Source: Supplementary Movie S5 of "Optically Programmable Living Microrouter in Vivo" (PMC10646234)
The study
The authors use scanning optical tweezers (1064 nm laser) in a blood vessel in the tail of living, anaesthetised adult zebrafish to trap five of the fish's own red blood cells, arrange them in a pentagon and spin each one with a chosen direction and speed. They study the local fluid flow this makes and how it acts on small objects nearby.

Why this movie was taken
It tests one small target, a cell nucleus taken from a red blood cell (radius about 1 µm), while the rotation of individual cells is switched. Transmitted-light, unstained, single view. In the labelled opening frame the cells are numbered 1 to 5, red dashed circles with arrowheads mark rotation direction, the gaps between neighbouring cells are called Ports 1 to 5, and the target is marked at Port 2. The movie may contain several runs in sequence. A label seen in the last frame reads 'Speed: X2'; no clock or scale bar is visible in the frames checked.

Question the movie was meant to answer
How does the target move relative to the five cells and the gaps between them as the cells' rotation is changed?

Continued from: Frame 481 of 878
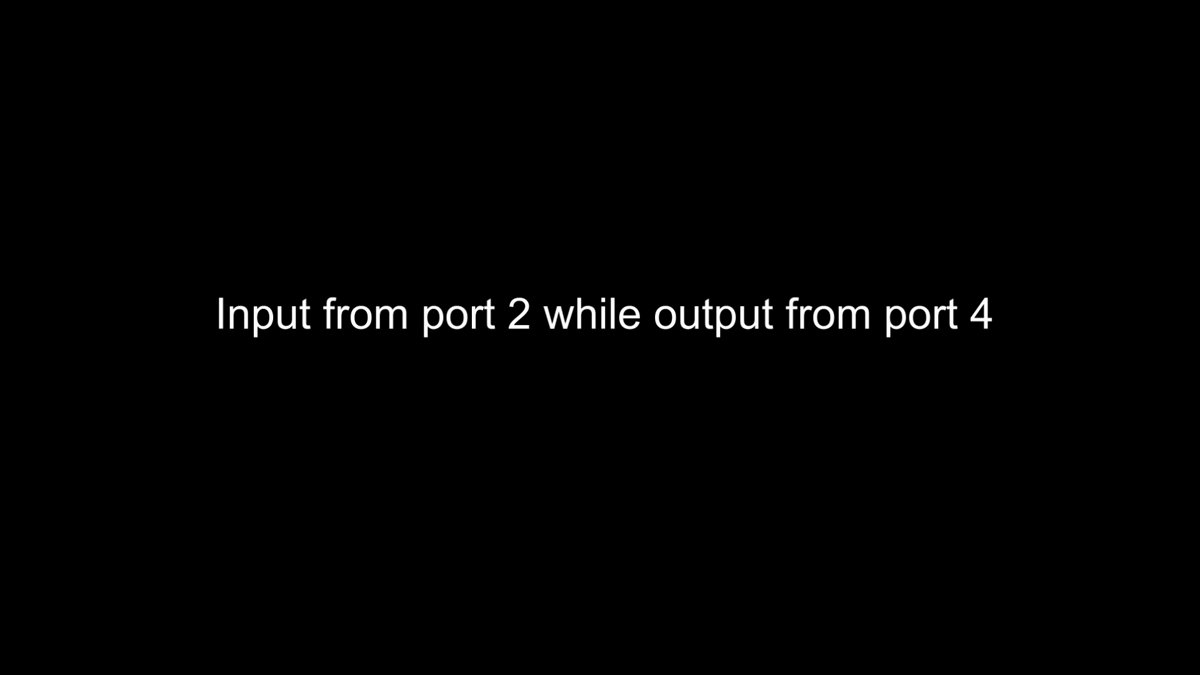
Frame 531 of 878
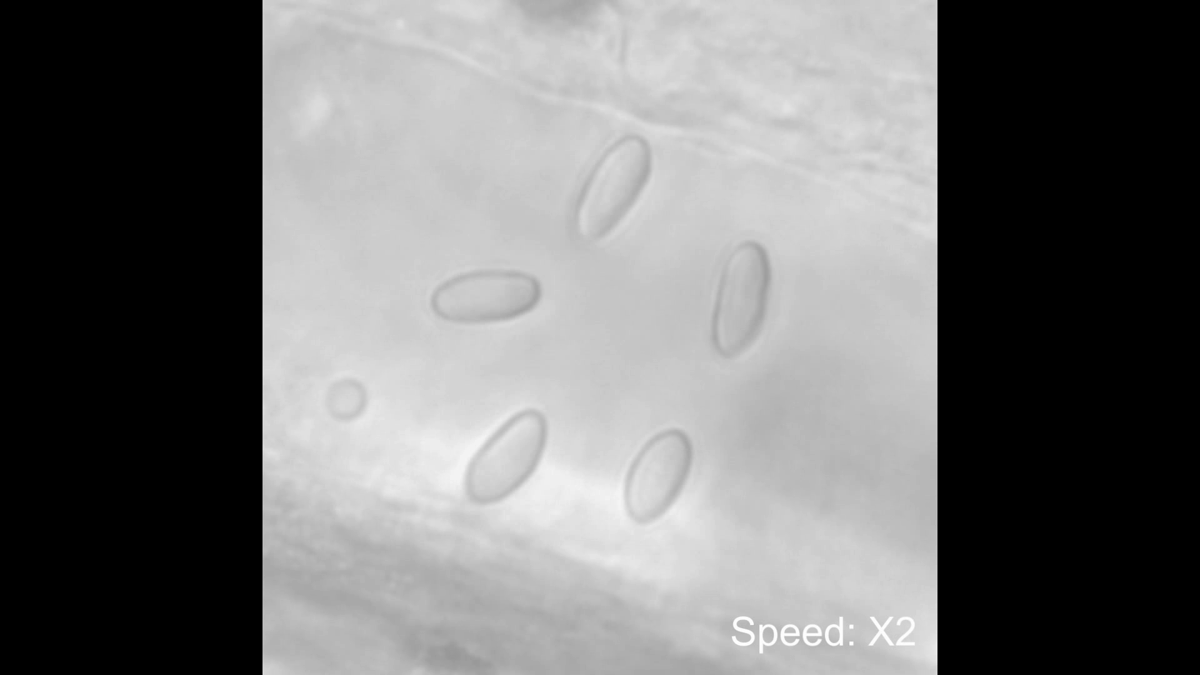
The third run opens with the nucleus parked outside Port 2 again, a little under one and a half red-cell lengths from the gap between cells 2 and 3. It left the second run beyond Port 3, so the operators probably trapped and carried it back during the cut, unless this is a different nucleus.

It again shows as a pale disc with a thin rim rather than the dark blur seen at the last exit. If it is the same nucleus, that supports a temporary shift in depth and argues against lasting damage.

The five red cells hold their pentagon with unbroken outlines. The gap at Port 2 is now more than twice the nucleus's width, so the cells do not block its entry, and plasma flow should decide whether it goes in. One live frame cannot show rotation, so the staged and fixed-pattern schemes for reaching Port 4 both remain open.

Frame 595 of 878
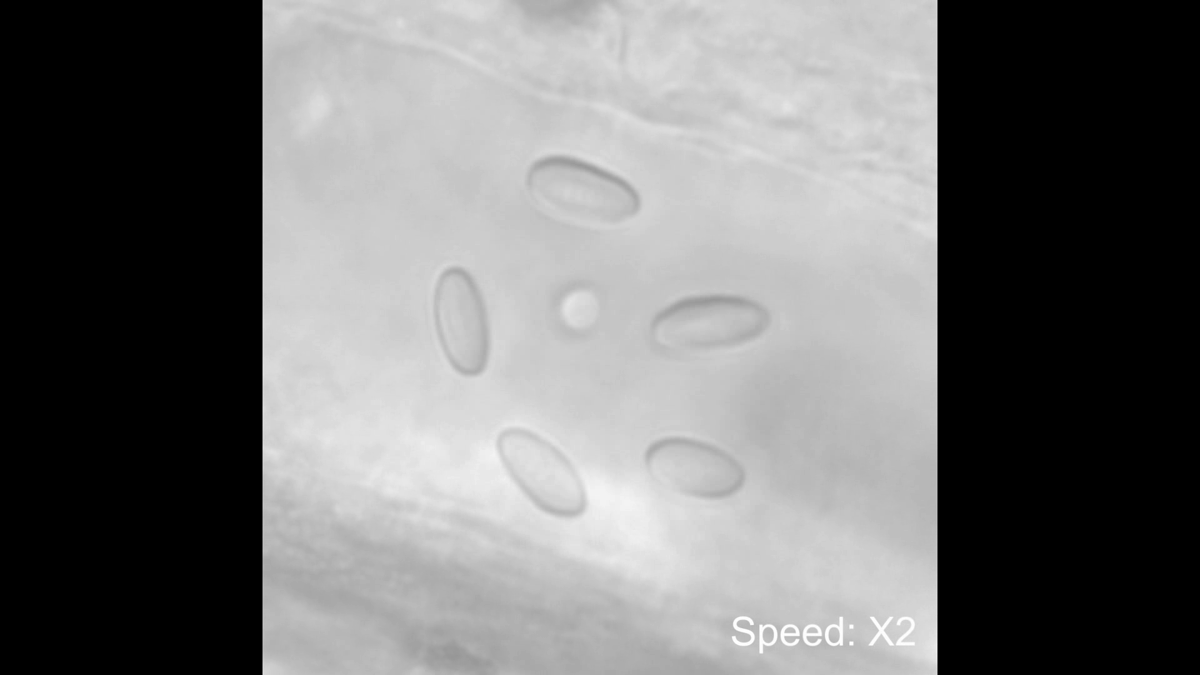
The nucleus has entered through Port 2 for a third time, and cell 2 is just being switched back to hold it. At the start all five cells turn clockwise; cell 2 almost stops near frame 538 and is anticlockwise by about 541, while cells 1, 3, 4 and 5 stay clockwise. Cells 1 and 5 sharing the sense of 3 and 4 argues against my fixed pattern.

The nucleus stays put until at least frame 563, over 20 frames after cell 2 reverses, then moves over half a red-cell length by 574 and about 1.8 lengths by 584, through the gap. Stillness amid rotation again suggests a trap released it late.

After 584 the nucleus slows, drifting about half a length toward cell 1, consistent with Port 1 being the outlet while cell 2 is reversed. Left alone, this setting would probably carry it out there. Between about 591 and 595, however, cell 2 checks and begins to turn clockwise again, closing that route. No exit toward Port 4 has begun. The nucleus now looks bright with a dark surround, probably from another change in depth.

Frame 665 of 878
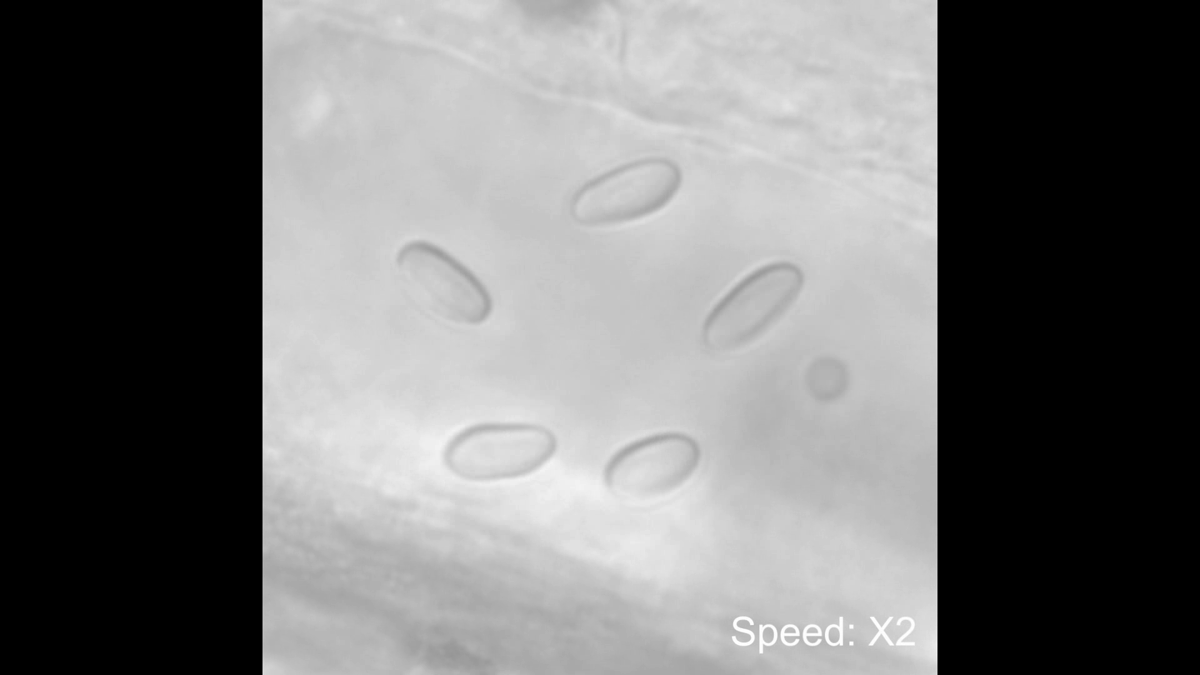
The nucleus reaches its third exit, leaving the ring through Port 4 between cells 4 and 5, after the same admit, hold and release stages as before. From about frame 595 to 633 all five cells turn clockwise at the same pace. Neighbours then oppose each other at every port, little plasma crosses the ring, and the nucleus hardly drifts. The central pause therefore probably reflects a deliberate holding state as well as weak central flow.

Held does not mean motionless: the nucleus rocks slightly, about once per turn of the cells (nine to ten frames). A rigid trap should have damped this, so it is probably loose in the plasma.

Near 635 cell 5 alone checks and reverses to anticlockwise, while cells 1 to 4 continue clockwise. Cells 4 and 5 should now both sweep plasma outward through Port 4. The nucleus creeps toward the port, then moves about 1.7 red-cell lengths between 653 and 665. Its brightness falls gradually from about 600 until it is darker than the plasma by 651, probably because it shifts in depth as it waits in and leaves the centre.

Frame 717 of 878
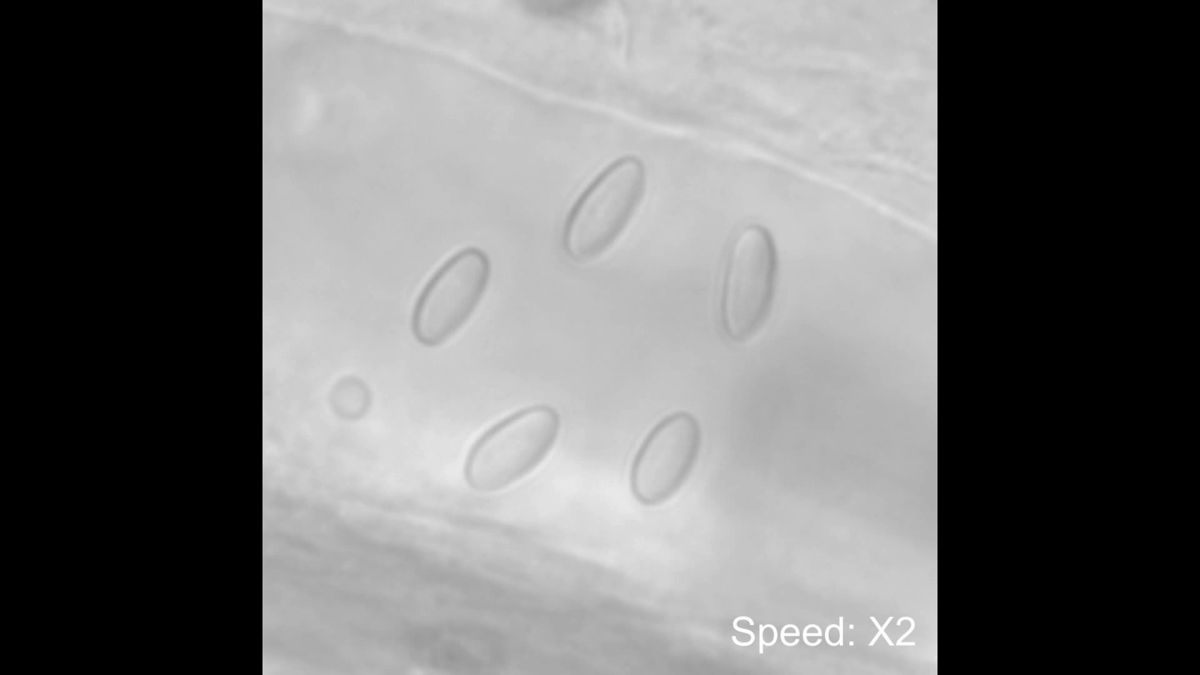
The fourth and last route begins with the nucleus outside Port 2 again, a little over one red-cell length from the gap between cells 2 and 3. The third run was cut as the nucleus left Port 4, and a title card set the new task, "Input from port 2 while output from port 5". The nucleus was probably trapped and carried back off screen, if it is the same one.

If the switching scheme holds, cell 2 should turn anticlockwise to draw the nucleus in. All five cells may then turn clockwise to hold it, before cell 1 alone reverses, so that cells 5 and 1 sweep plasma out through Port 5. Port 1 would then be the inlet.

Port 5 opens toward a nearby vessel wall, where plasma must slow and turn along it, so the nucleus may slow or deflect after leaving. The red cells remain intact, and four of them now lie nearly parallel, but one live frame cannot show which way they turn.

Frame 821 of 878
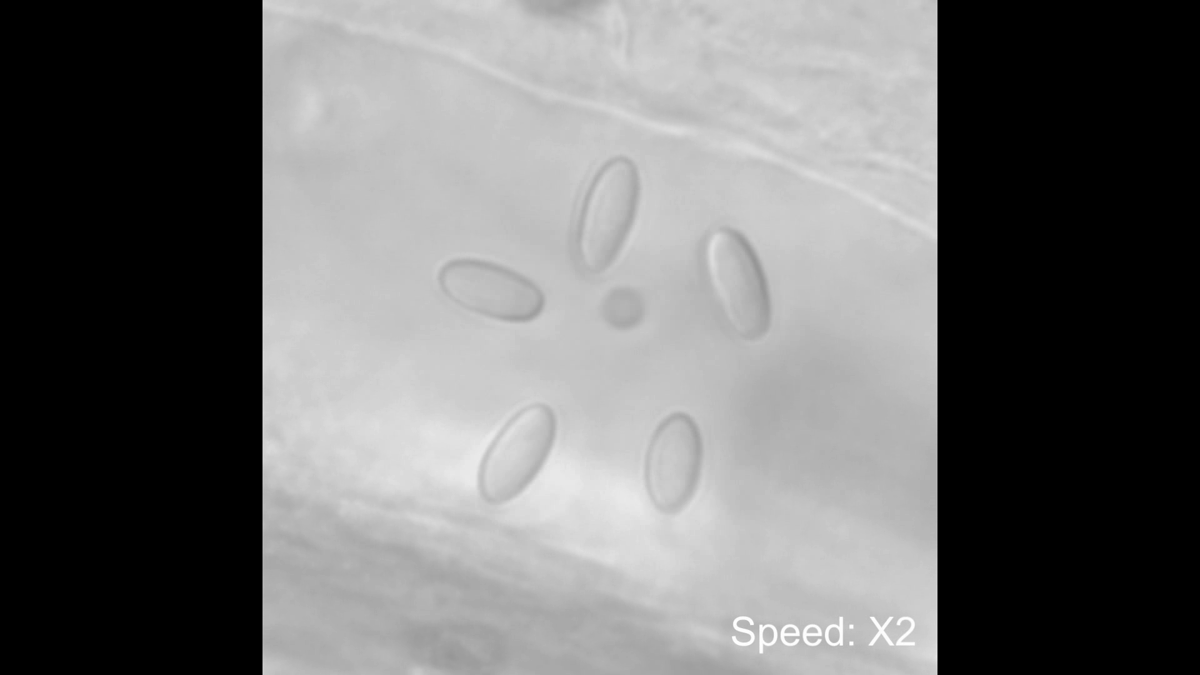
The nucleus enters through Port 2 for the fourth time and is now being kept inside the ring, with no exit toward Port 5 yet. Cell 2 turns anticlockwise from the start of this run, while the other four turn clockwise, as expected for entry. Cell 1 also turns, about once every ten frames, but more unevenly than the rest; its outer tip comes close to the vessel wall, so wall drag may be the reason. Near frames 741–745 cells 1, 4 and 5 briefly stall together, then resume.

The nucleus stays put until about 747, then advances about a quarter of a red-cell length by 752, one length by 769 and 2.3 by 786. This quickening supports stronger inflow near the gap.

Cell 2 turns clockwise again from about 785, and from then to 821 all five cells turn alike. The nucleus stops advancing and drifts little, which repeats the earlier holds with little plasma crossing the ports. It does swing by up to about 0.4 of a length, roughly once per turn of the cells, so their passing ends probably rock it. The nucleus also darkens, probably shifting in depth. Cell 1's predicted reversal has not begun.

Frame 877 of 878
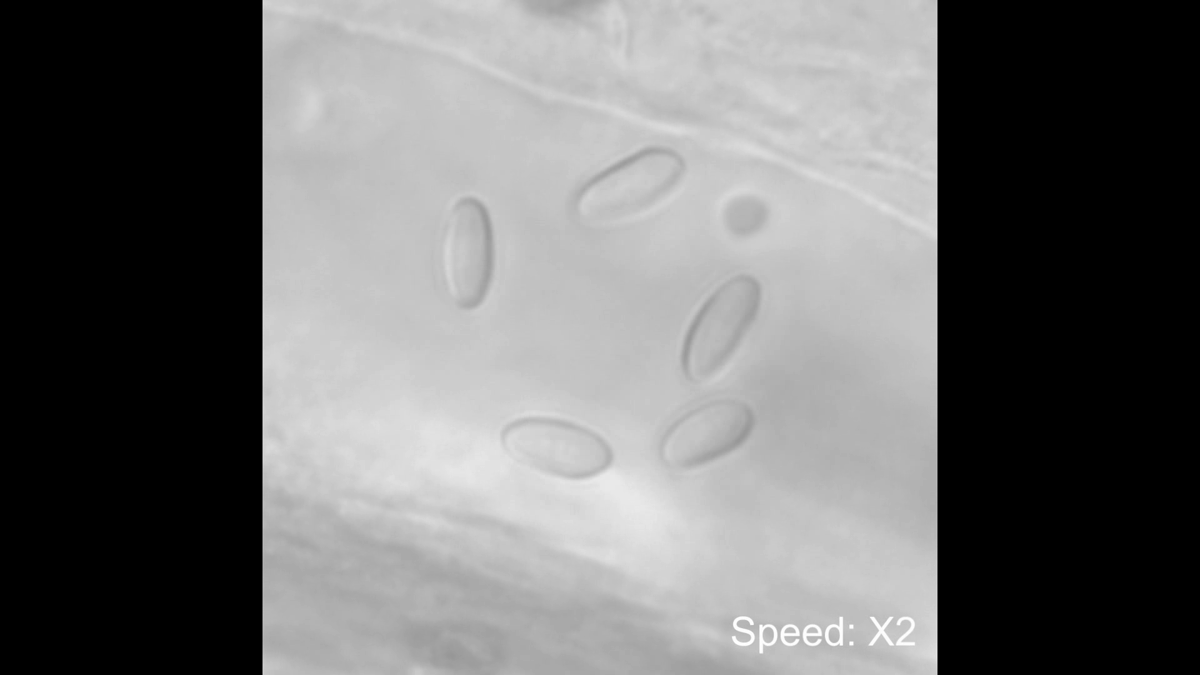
The ring completes its fourth route, sending the nucleus out through Port 5 between cells 5 and 1. Until about 851 the holding state persists: all five cells turn clockwise, and the nucleus only wavers, edging a little toward cell 1. Cell 1 then checks and, by about 858, is turning anticlockwise while cells 2 to 5 continue clockwise, which confirms the predicted reversal. In the last four frames the cells turn only about 30 to 45 degrees per two frames instead of 75, and these finer steps show the same directions directly.

Cells 1 and 5 should then both sweep plasma outward through Port 5. The nucleus leaves almost at once, probably because it already lies close to that port, and moves about one length in 858–868. It turns to run more along the vessel wall, as expected. It nearly stops only after 873, when the cells' steps also shrink, so its slowing cannot be credited to the wall or to distance; slower rotation or slower playback explains it as well.

One entrance has now led to four different exits, so the rotation pattern, rather than fixed drift, most plausibly steers the nucleus. The red cells' outlines remain intact.

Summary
Five of the fish's own red blood cells act as a switchable pump inside a tail vessel. Each trapped cell turns about once every ten frames, around a point well off its centre, and drags viscous plasma with it. Neighbours turning in opposite senses move plasma through the gap between them, while neighbours turning in the same sense largely cancel. Reversing one cell should therefore make one flanking port an inlet and the other an outlet.

The movie shows four runs, timed by frame number because there is no clock. Each has three stages. Cell 2 turns anticlockwise and the nucleus enters at Port 2. Cell 2 then rejoins the others, and with all five clockwise the nucleus is held inside (about 207–237, 383–433, 595–633 and 785–851). Finally one cell reverses to release it: cell 2 near 240 for Port 1, cell 4 near 435 for Port 3, cell 5 near 635 for Port 4, and cell 1 near 855 for Port 5. The red cells keep their oval outlines throughout.

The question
The nucleus enters at Port 2 each time, stops in the ring's centre while all cells turn alike, and leaves through the port named on the title card, next to whichever cell has reversed. One entrance leading to four exits argues strongly against fixed background drift. Frames 257, 479, 665 and 877 show the exits.

The movie answers the question clearly for the nucleus's path and for the order of switching. Direction is well supported: the cells' off-centre swing rules out half-turn errors, and the finer steps at 873–877 agree, though an unseen extra whole turn per sampled step remains possible elsewhere. The plasma flow itself is invisible. During the holds the nucleus rocks about once per turn of the cells, which suggests it moves with the plasma and is not trapped. Before entry a trap is likely: it stays still for 20 or more frames while cell 2 is already reversed. There is one run per route and no run without rotation.

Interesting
The nucleus changes appearance: bright with a dark surround in the centre (595), and dark at two exits (479, 877). It is a pale disc again at 531. It probably moves in depth, lifted by three-dimensional flow or pushed by laser light; reversible swelling is less likely. I am moderately sure. Imaging several focal planes while tracking its diameter would test this.

The red cells show no visible lasting deformation after repeated turning. Nucleated vertebrate red cells carry a marginal band of microtubules beneath the membrane (PMC9687212), which may help them keep their oval shape here. The intact outlines are clear, but the cause is a guess. Microtubule disruption and a membrane-leak dye would test support and hidden damage.

Ordinary blood flow seems almost absent: no other blood cells appear in the live frames, and the nucleus has little net drift while held. The vessel may be a slow or temporarily stalled branch. I am fairly sure flow is weak, but not why. Tracking tracer particles before, during and after trapping, alongside heartbeat, would show whether the ring still steers under normal flow.

